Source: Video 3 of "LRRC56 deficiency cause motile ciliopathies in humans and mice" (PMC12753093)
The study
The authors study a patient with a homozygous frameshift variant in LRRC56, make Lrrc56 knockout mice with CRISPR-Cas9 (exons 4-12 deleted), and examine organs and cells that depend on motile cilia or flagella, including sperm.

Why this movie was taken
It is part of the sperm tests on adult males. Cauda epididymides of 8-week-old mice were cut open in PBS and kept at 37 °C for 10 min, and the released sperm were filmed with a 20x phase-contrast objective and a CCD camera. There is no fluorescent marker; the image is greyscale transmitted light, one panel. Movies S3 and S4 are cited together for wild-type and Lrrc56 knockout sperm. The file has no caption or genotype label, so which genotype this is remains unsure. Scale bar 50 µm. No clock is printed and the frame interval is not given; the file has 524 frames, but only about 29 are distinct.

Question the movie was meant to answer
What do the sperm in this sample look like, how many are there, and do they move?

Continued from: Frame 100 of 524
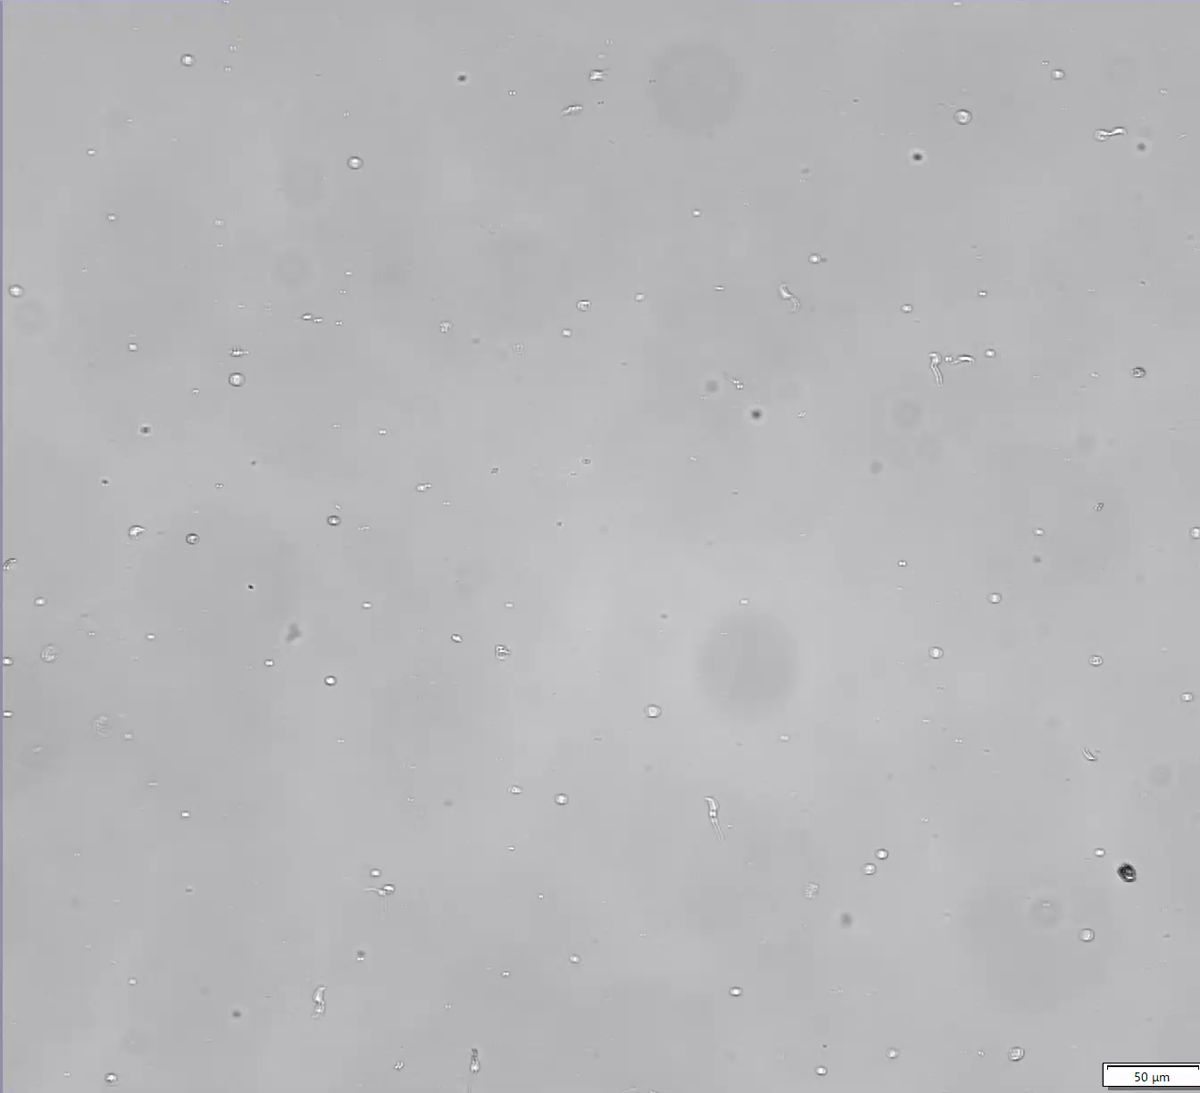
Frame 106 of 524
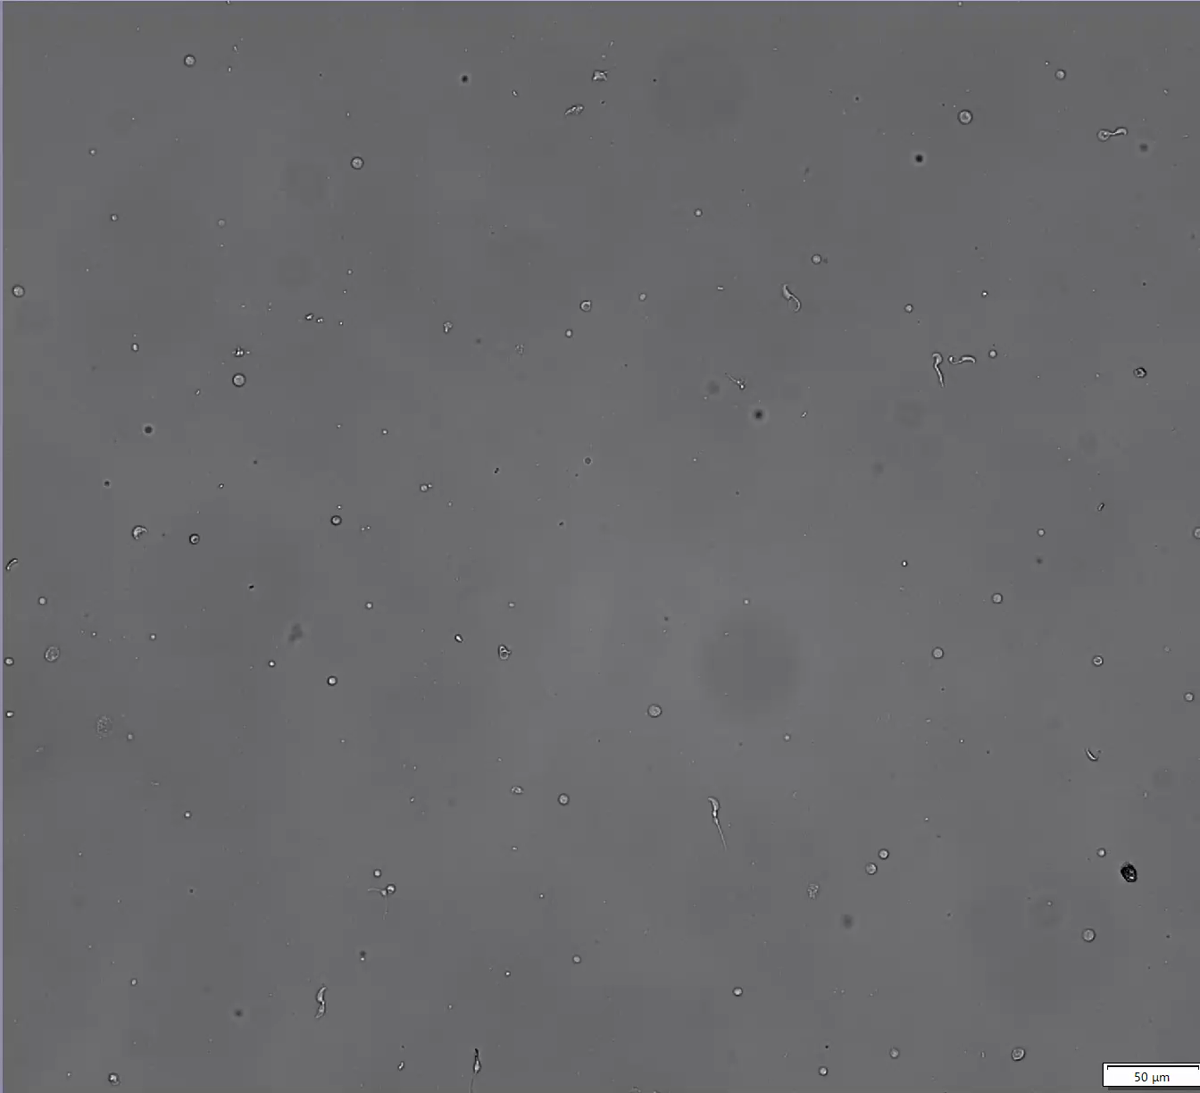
The sperm remain inert now that the stage has settled. Sperm, round bodies and debris share a residual shift of only about a micrometre, and the hooked cell, the looped cell, the dumbbell-shaped one and the side-by-side pair keep their bends. The hooked cell's tail is single and nearly straight again, confirming that its doubling was motion blur. It still tapers out at about 25-30 µm overall, with compact lumps at the neck, perhaps retained cytoplasm or a poorly organised midpiece.

The sharper view also clarifies the recently exposed strip: it contains a crescent-shaped body and a short curved rod, each under about 10 µm and without a visible tail. With a similar sickle-shaped piece elsewhere, these could be detached sperm heads. If so, some tails probably broke off at a weak neck or during release, so failed elongation need not explain every short cell. Motor failure, death and sticking to the glass remain unresolved.

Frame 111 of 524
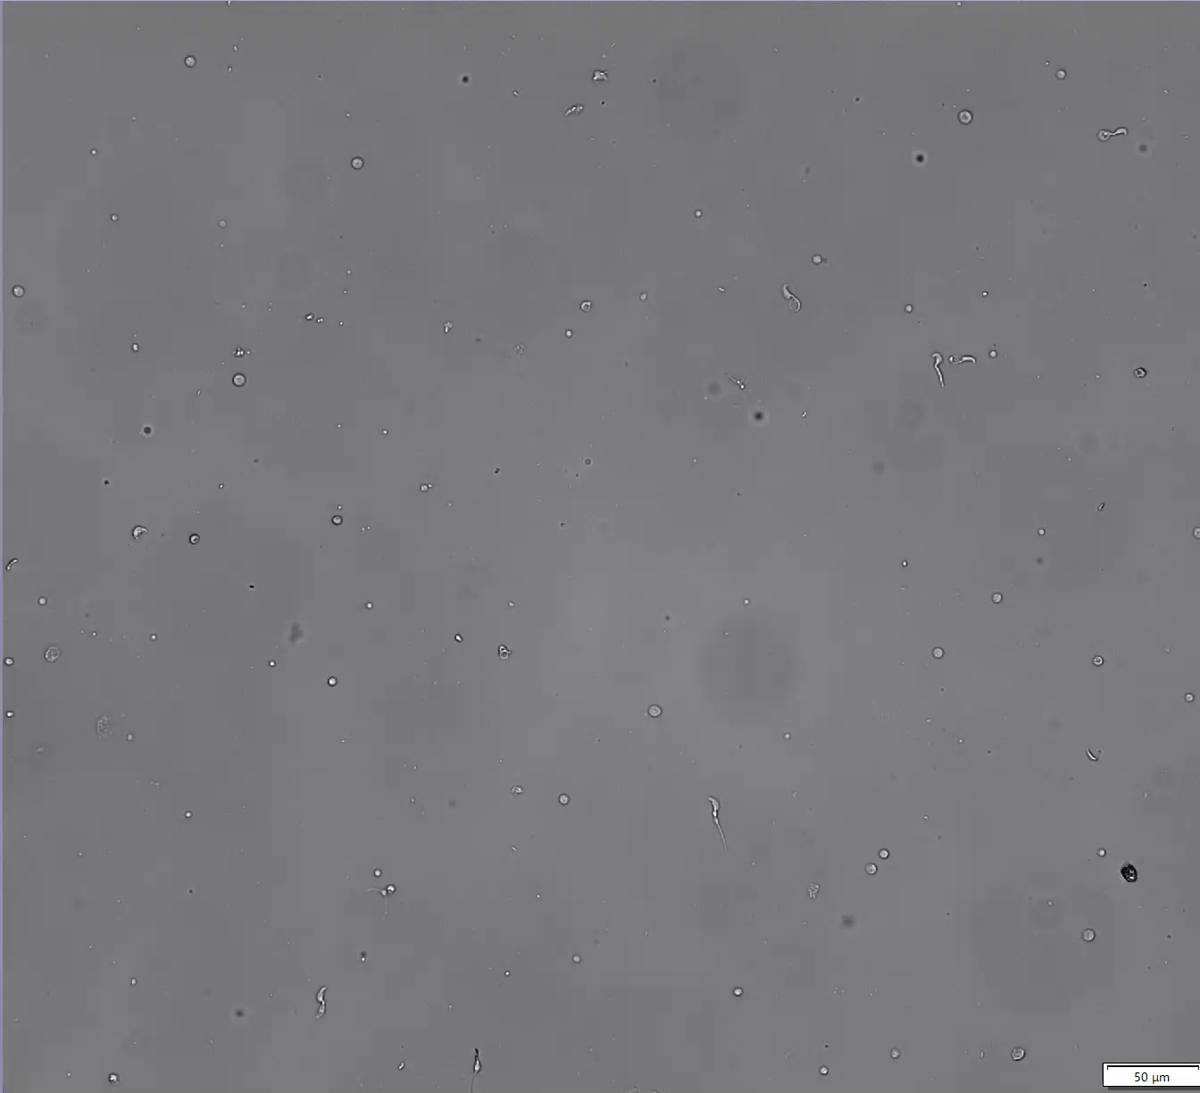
The sperm did not visibly change over this short interval. With the stage at rest, the hooked cell keeps its head angle, its neck lumps and its nearly straight tapering tail. The looped cell, the dumbbell-shaped one and the side-by-side pair also hold their bends. The medium and the cells brightened together, so this is lighting and not a cellular response.

The steady heads add a check that does not depend on seeing the thin tail tips. In a free sperm, a beating tail rocks the head from side to side, and no head here turns measurably. A hidden tail tip making strong beats is therefore unlikely, though a weak twitch, or a beat in a cell whose head is stuck to the glass, could be missed. This still fits tails that generate little or no dynein-driven force, but it cannot separate a motor or assembly defect from cell death, nor settle the genotype.

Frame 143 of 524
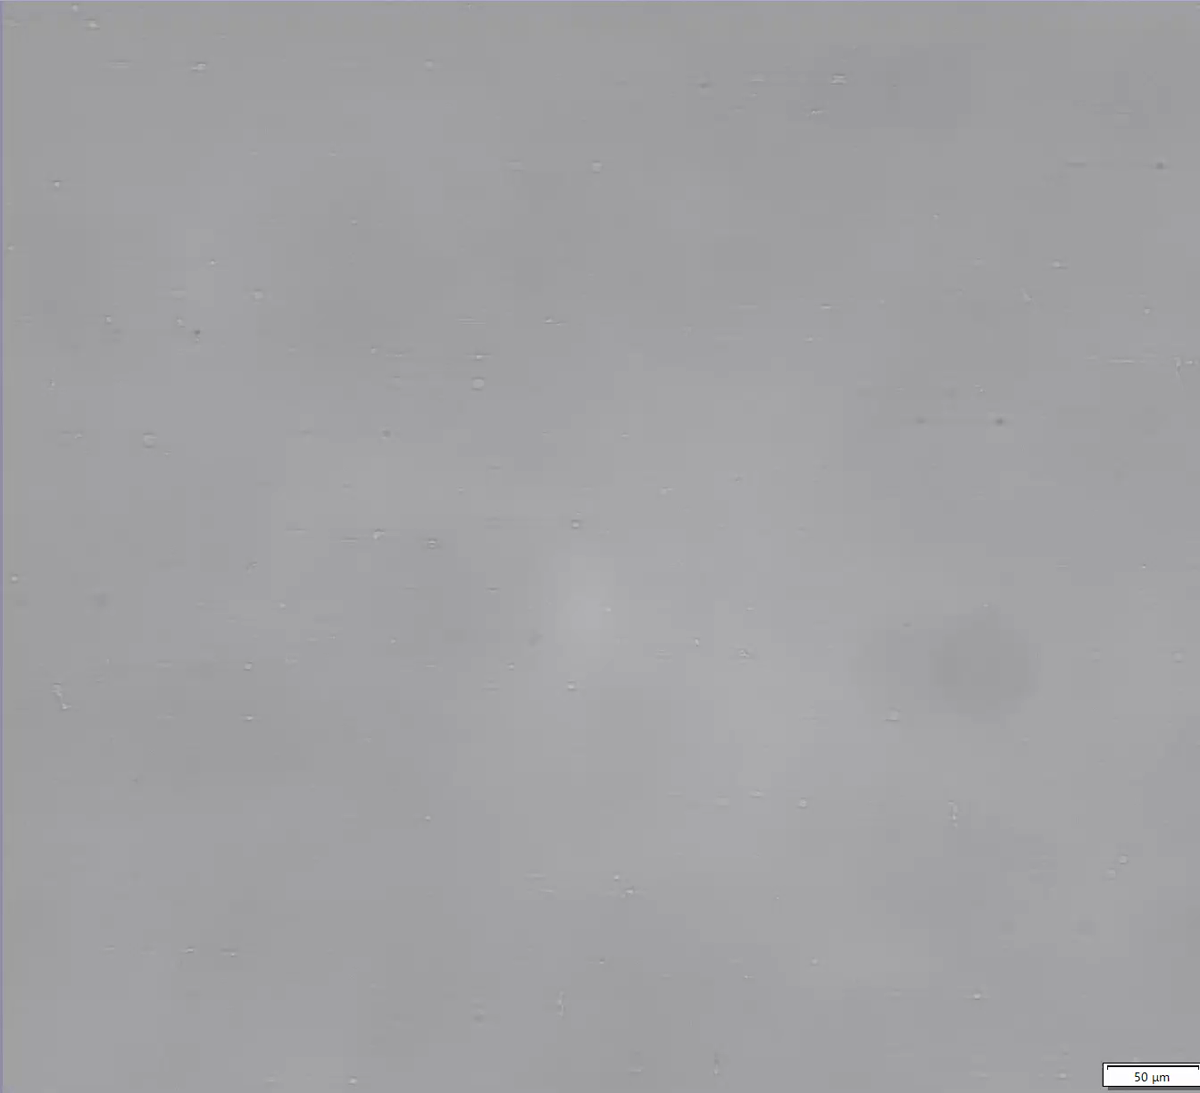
The sperm stay passive: before the stage moved again, the hooked cell with the tapering tail, the looped cell and the side-by-side pair held the same bends and head angles, giving a further stretch without a dynein-driven wave. The hooked cell, the pair, round bodies and out-of-focus specks then all travel about 125 µm in the same direction with their spacing essentially kept, so the stage carried them. A fast swimmer should have broken from this pattern, and none does.

The cells have not lysed or lost their tails; motion blur and a brighter, low-contrast image hide the thin parts, so small twitches and tail lengths cannot be judged now. The dumbbell-shaped cell has been carried out of view. In the newly exposed strip, only one short, curved, perhaps sperm-like body about 10-15 µm long stands out among a few round bodies and specks. Intact sperm may be scarce there too, but this needs a sharper view.

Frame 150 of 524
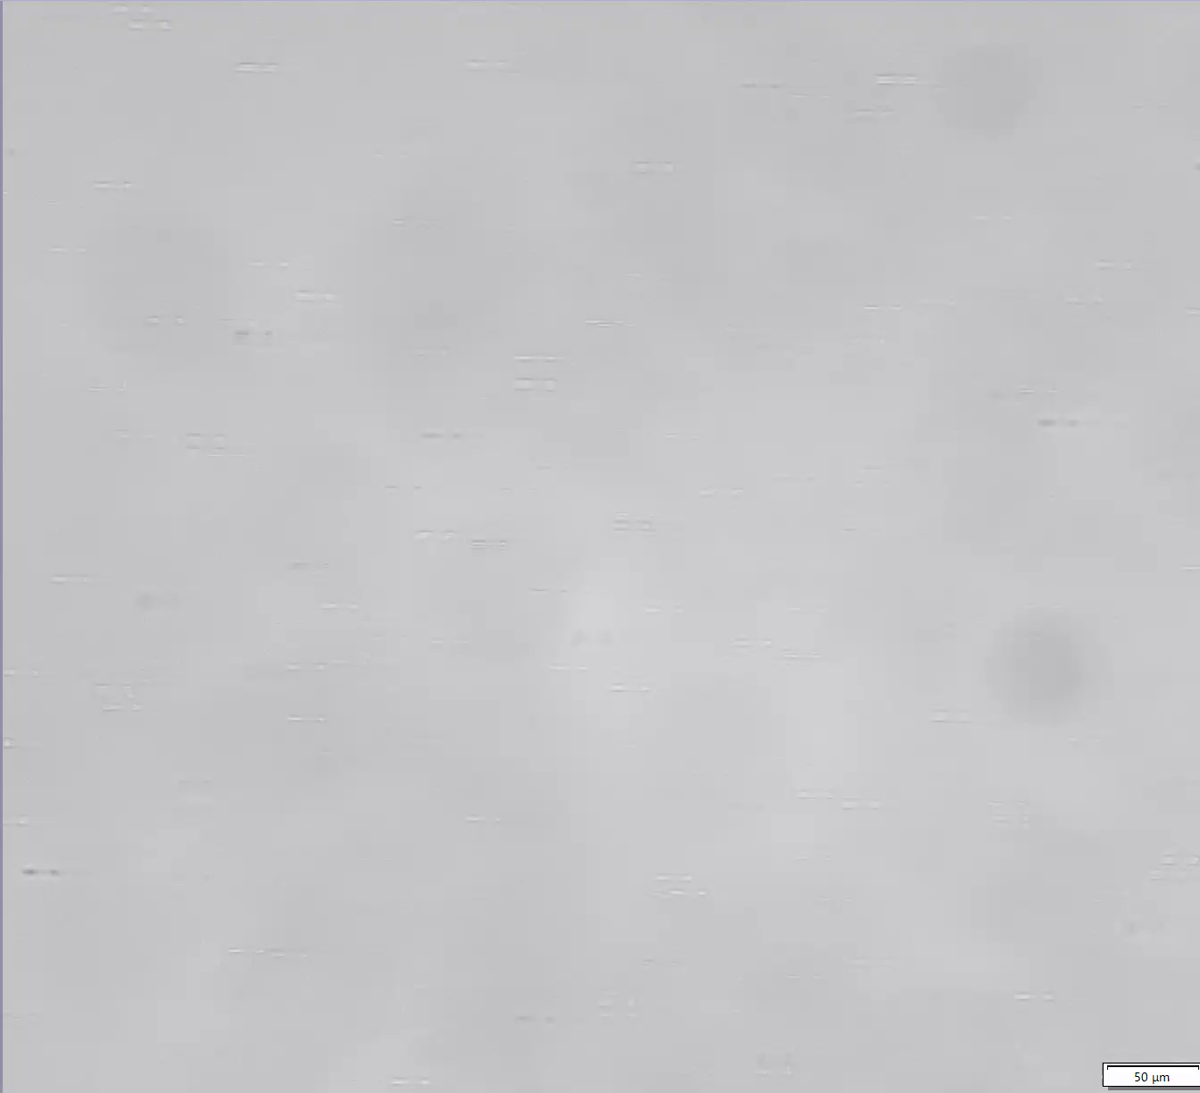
The sperm are still being carried passively, with no sign of propulsion of their own. The hooked cell, the short curved body that entered most recently, round bodies, specks and even strongly out-of-focus objects all travel about a further 30 µm in the same direction as before, so the stage is still moving.

The blur now works as a crude motility test. Each object is smeared into a doubled trace of similar length and angle, about 20 µm long, whether it is a cell or inert debris. A progressive sperm would add its own velocity and leave a trace that was longer, shorter or tilted, and none stands out. This argues against vigorous swimmers, but many traces cannot be identified as sperm, and a weak beat in place would be hidden.

Tail length and bend cannot be read here, so the failed-assembly reading is neither strengthened nor weakened. The narrow new strip shows only a few smeared particles and no recognisable sperm.

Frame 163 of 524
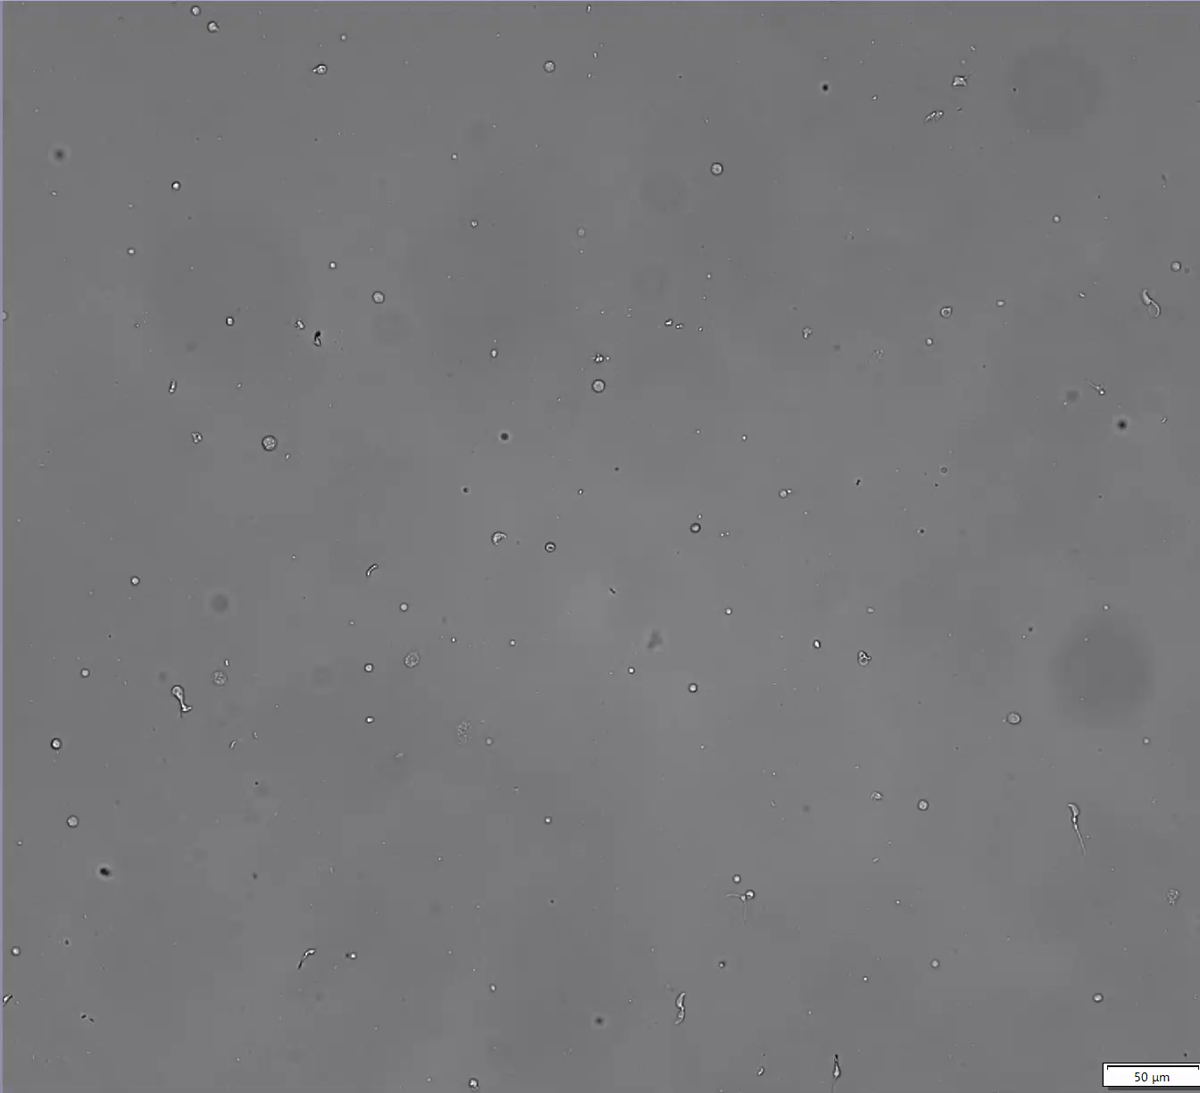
The sperm come to rest with the stage and still show no beating. Sperm, round bodies and defocused specks were carried about 30 µm further together, then stopped. Once settled, the hooked cell and the looped cell keep their bends and head angles, giving no sign of dynein-driven bending. The hooked cell still carries neck lumps and a tail tapering out at about 25-30 µm overall, so the blur had hidden its shape without altering it. The later darkening is lighting, since cells and medium dim together.

The clear view supplies the missing check on the recently exposed area. It contains a knobbed body with a narrow waist, about 15-20 µm long, a smaller curved body and many round bodies, but no evident sperm with a full tail. Scarcity and malformation therefore extend across several neighbouring areas, which fits poor production of intact sperm. The knobbed body could be a sperm with retained cytoplasm or a coiled tail, or a deformed germ cell; breakage during release and cell death also remain possible.

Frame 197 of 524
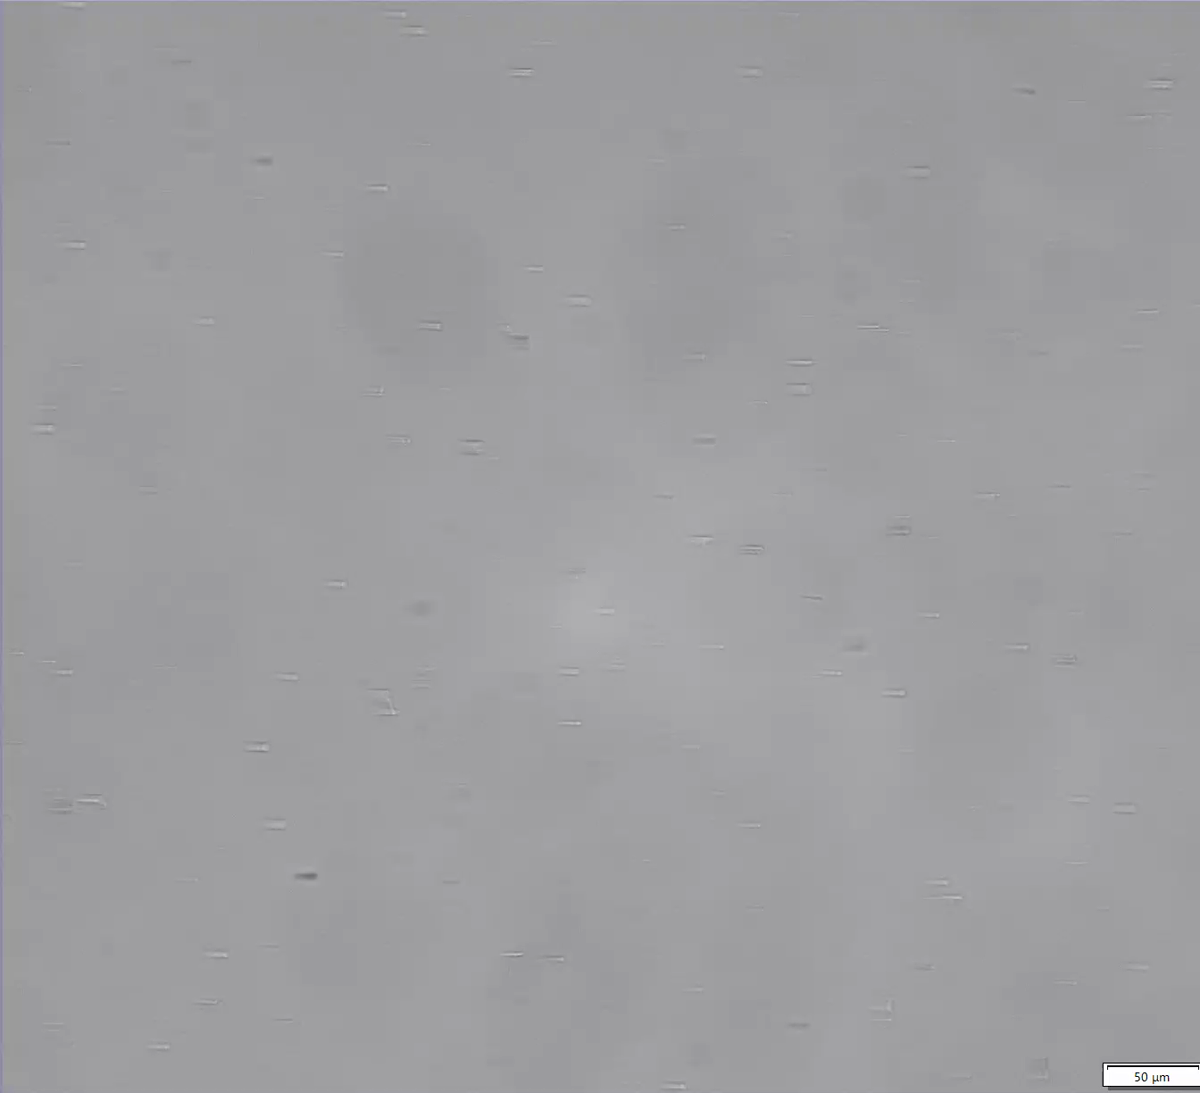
The sperm still produce no movement of their own. Before the stage moves, the hooked cell with the tapering tail, the looped cell and the knobbed body keep their places, bends and head angles. Meanwhile, a few dark, free-looking particles shift by about a micrometre, and a small dark rod tumbles through roughly 40 degrees. The contrast suggests that the fluid is not frozen and that these sperm are resting on, perhaps stuck to, the glass. Stuck sperm with working dynein can still beat their tails, and no such beat is visible.

The knobbed body, round bodies and debris are then carried about 110 µm together, with their spacing kept and parallel smears of similar length, so no vigorous swimmer stands out. The hooked cell has left the field, ending the best record of a single tail. The newly exposed strip contains mostly smeared small bodies and one elongated trace with a bent end, possibly another sperm or fragment. Blur prevents any reading of its tail or beat.

